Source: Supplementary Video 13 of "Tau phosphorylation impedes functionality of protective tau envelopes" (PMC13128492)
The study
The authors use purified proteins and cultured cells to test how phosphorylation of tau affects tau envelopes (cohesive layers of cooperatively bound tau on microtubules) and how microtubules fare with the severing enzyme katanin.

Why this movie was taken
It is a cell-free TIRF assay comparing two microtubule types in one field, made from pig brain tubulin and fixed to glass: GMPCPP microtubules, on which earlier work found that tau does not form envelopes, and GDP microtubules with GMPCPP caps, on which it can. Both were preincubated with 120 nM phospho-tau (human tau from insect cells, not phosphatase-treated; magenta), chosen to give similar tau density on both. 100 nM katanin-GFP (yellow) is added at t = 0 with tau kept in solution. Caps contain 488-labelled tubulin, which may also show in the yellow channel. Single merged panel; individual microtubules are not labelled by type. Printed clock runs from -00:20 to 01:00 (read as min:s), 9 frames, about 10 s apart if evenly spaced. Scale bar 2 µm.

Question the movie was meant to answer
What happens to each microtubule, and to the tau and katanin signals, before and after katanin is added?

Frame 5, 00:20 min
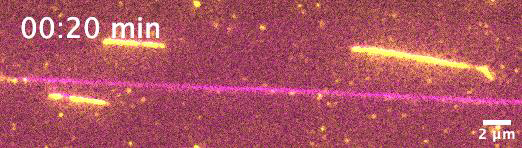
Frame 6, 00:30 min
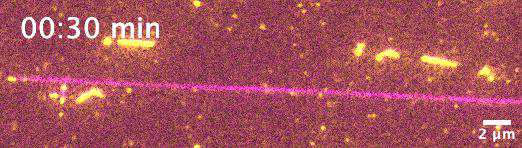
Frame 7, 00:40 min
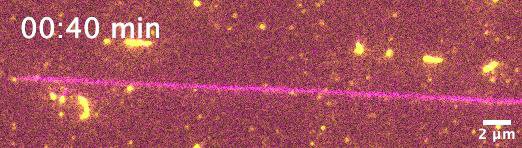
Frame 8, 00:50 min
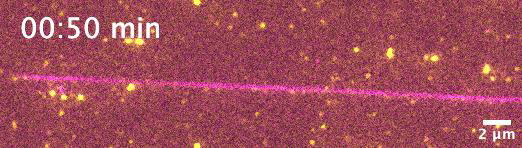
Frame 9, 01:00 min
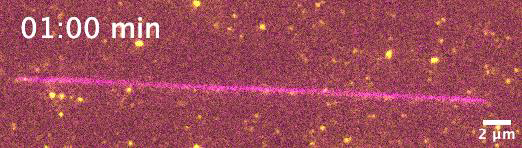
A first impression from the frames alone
Protected microtubule loses at least 2.5 µm of bright-tau lattice within one interval, with no katanin focus marking the site. Frames: bright tau runs to the field edge at 00:50, but at 01:00 it ends inside the field and at least 2.5 µm is gone. No strong katanin spot lies at the new end in earlier frames. Established: tau envelopes hinder katanin, and GDP lattice that loses its GMPCPP cap depolymerises. Inference: either the unseen cap was lost and the GDP lattice shrank fast despite tau, or one or a few katanin molecules cut through tau-covered lattice and the outer piece left. The first would mean that blocking katanin and stabilising an exposed end are separable functions of phospho-tau. The second would mean the envelope can be breached without visible katanin build-up.

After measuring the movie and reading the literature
Tau-coated microtubule end vanishes after katanin addition
In the last ten seconds of the movie the 'protected' tau-covered microtubule loses at least 2.8 µm of tau signal from one end, most likely because its stabilising cap outside the picture was destroyed and the unstable lattice behind it fell apart, a process the authors themselves report.

What caused this loss cannot be tested in this movie: the cap at that end is outside the field, frames are 10 s apart and tubulin is not imaged along the lattice. The loss itself is real. On the single long tau-covered microtubule, tau in the last 30 px before the right edge is 65-83 units in frames 1-8 and 0.8 in frame 9, while the rest of its lattice stays near 61. The new end lies at x = 484.6 px, so at least 2.8 µm of tau signal disappeared between 00:50 and 01:00. The edge is sharp and no piece is left.

No strong katanin focus marks the site. In equal windows the future end stays at or below the lattice's 95th percentile, except frame 6, which just reaches it (22.7 versus 22.3); the left-edge katanin patch reads 36-127. A faint or brief focus is not excluded.

I favour cap loss followed by depolymerisation (about 70%). In the dephospho-tau companion movie, where both caps are visible, katanin destroys them, and the right tau-covered end then recedes about 0.6 µm per 10 s without a strong focus. Measurements against: that end is at least four times slower, its partner barely moves, and the left end of our own microtubule is still in frames 7-9. Only 1 of 4 such ends is fast. Published tau-bound GDP microtubules shrink at 7.6 ± 3.7 or, with a patch-defective mutant, 11.0 ± 5.4 µm/min; about 17 µm/min is high but possible.

A cut within the envelope is the main rival (about 22%). The paper counts such cuts, more often with phospho-tau, and one in the taxol phospho-tau movie opens without a katanin focus. Detachment is less likely, though a short fragment in the companion movie swings and vanishes.

The source paper decides novelty. It states that GDP microtubules quickly disassembled through microtubule instability once katanin had disintegrated their caps, and moved to taxol microtubules for that reason. Its Extended Data Fig. 9 covers the second reading. Fig. 5a uses this field, but its '1:00' panel matches, by eye, the movie's 00:50 frame, so the loss is not pictured. The supplementary legends do not mention it.

What remains is a question: whether phospho-tau slows an exposed GDP end less than dephospho-tau does. One end of each kind cannot answer it.

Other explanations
(1) Katanin cut inside the tau-covered lattice, with the outer piece lost or depolymerised (about 22%). For: the paper counts such cuts and finds more in phospho-tau envelopes (about 0.15 per µm per min, read by eye from Extended Data Fig. 9b); in Video 15 (1 cut seen) a gap opens at x = 93-97 px around frames 92-102 with katanin there no higher than on neighbouring lattice (11-17 versus 24-29), so a cut need not show a focus; a sharp end fits; frame 6 katanin at the future end is at the lattice's 95th percentile. Against: no stub or bent piece, unlike the piece that stays in Video 15 (taxol, so not a strict control). A cut followed by shrinkage of both new ends cannot be separated from cap loss at this sampling. (2) The end bent out of the evanescent field or detached (about 6%). For: a dephospho-tau GDP fragment in Video 14 swings, then vanishes between 00:50 and 01:00. Against: the microtubule kept its line for eight frames and the edge is sharp. (3) Tau left but lattice stayed (about 1%): newly bare lattice should load katanin, and katanin beyond the new end in frame 9 is at background. (4) Display, splice, focus or drift artefact (about 1%): tau elsewhere is unchanged.

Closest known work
PMC13128492 (source, opened): same system and process; does not point to this event. PMC9589210 (opened, passages): tau patches slow shrinkage of dynamic GDP microtubules, and a patch-defective mutant shrinks faster; no katanin, no phosphorylation. PMC13619133 (opened, word search only): hyperphosphorylation impairs cooperative tau binding; the words searched (katanin, shrinkage, severing) matched only in its reference list. PMC6618852 (abstract only): katanin depolymerises stabilised microtubules. The 2019 tau-envelope and katanin paper (Siahaan, Nature Cell Biology) was not found in the open collection and not read. Left as new: only the untested question whether phospho-tau slows an exposed GDP end less than dephospho-tau.

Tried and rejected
Looked for a displaced or dim piece in frame 9: none. Tested for a katanin focus at the future end, first with peak versus window values (not like for like), then with equal 9-px windows: no strong focus; frame 6 borderline. An earlier statement that the left patch is ten-fold brighter was dropped: it is roughly 2 to 15 times, frame by frame. Ends of taxol microtubules re-measured: in Video 16 the right end recedes from 265 to 248 px over frames 6-116 with katanin not above lattice; in Video 15 the left end recedes from about 41 to 58 px (frames 20-120), with katanin there rising to 20-27 late, within about 1.2 SD of a noisy lattice. Negative katanin patches in kymographs come from neighbouring microtubules in the background strip. Early left-edge fits here and Video 14 right-end fits before cap loss were not used. A phospho/dephospho rate comparison was rejected as n = 1 each.

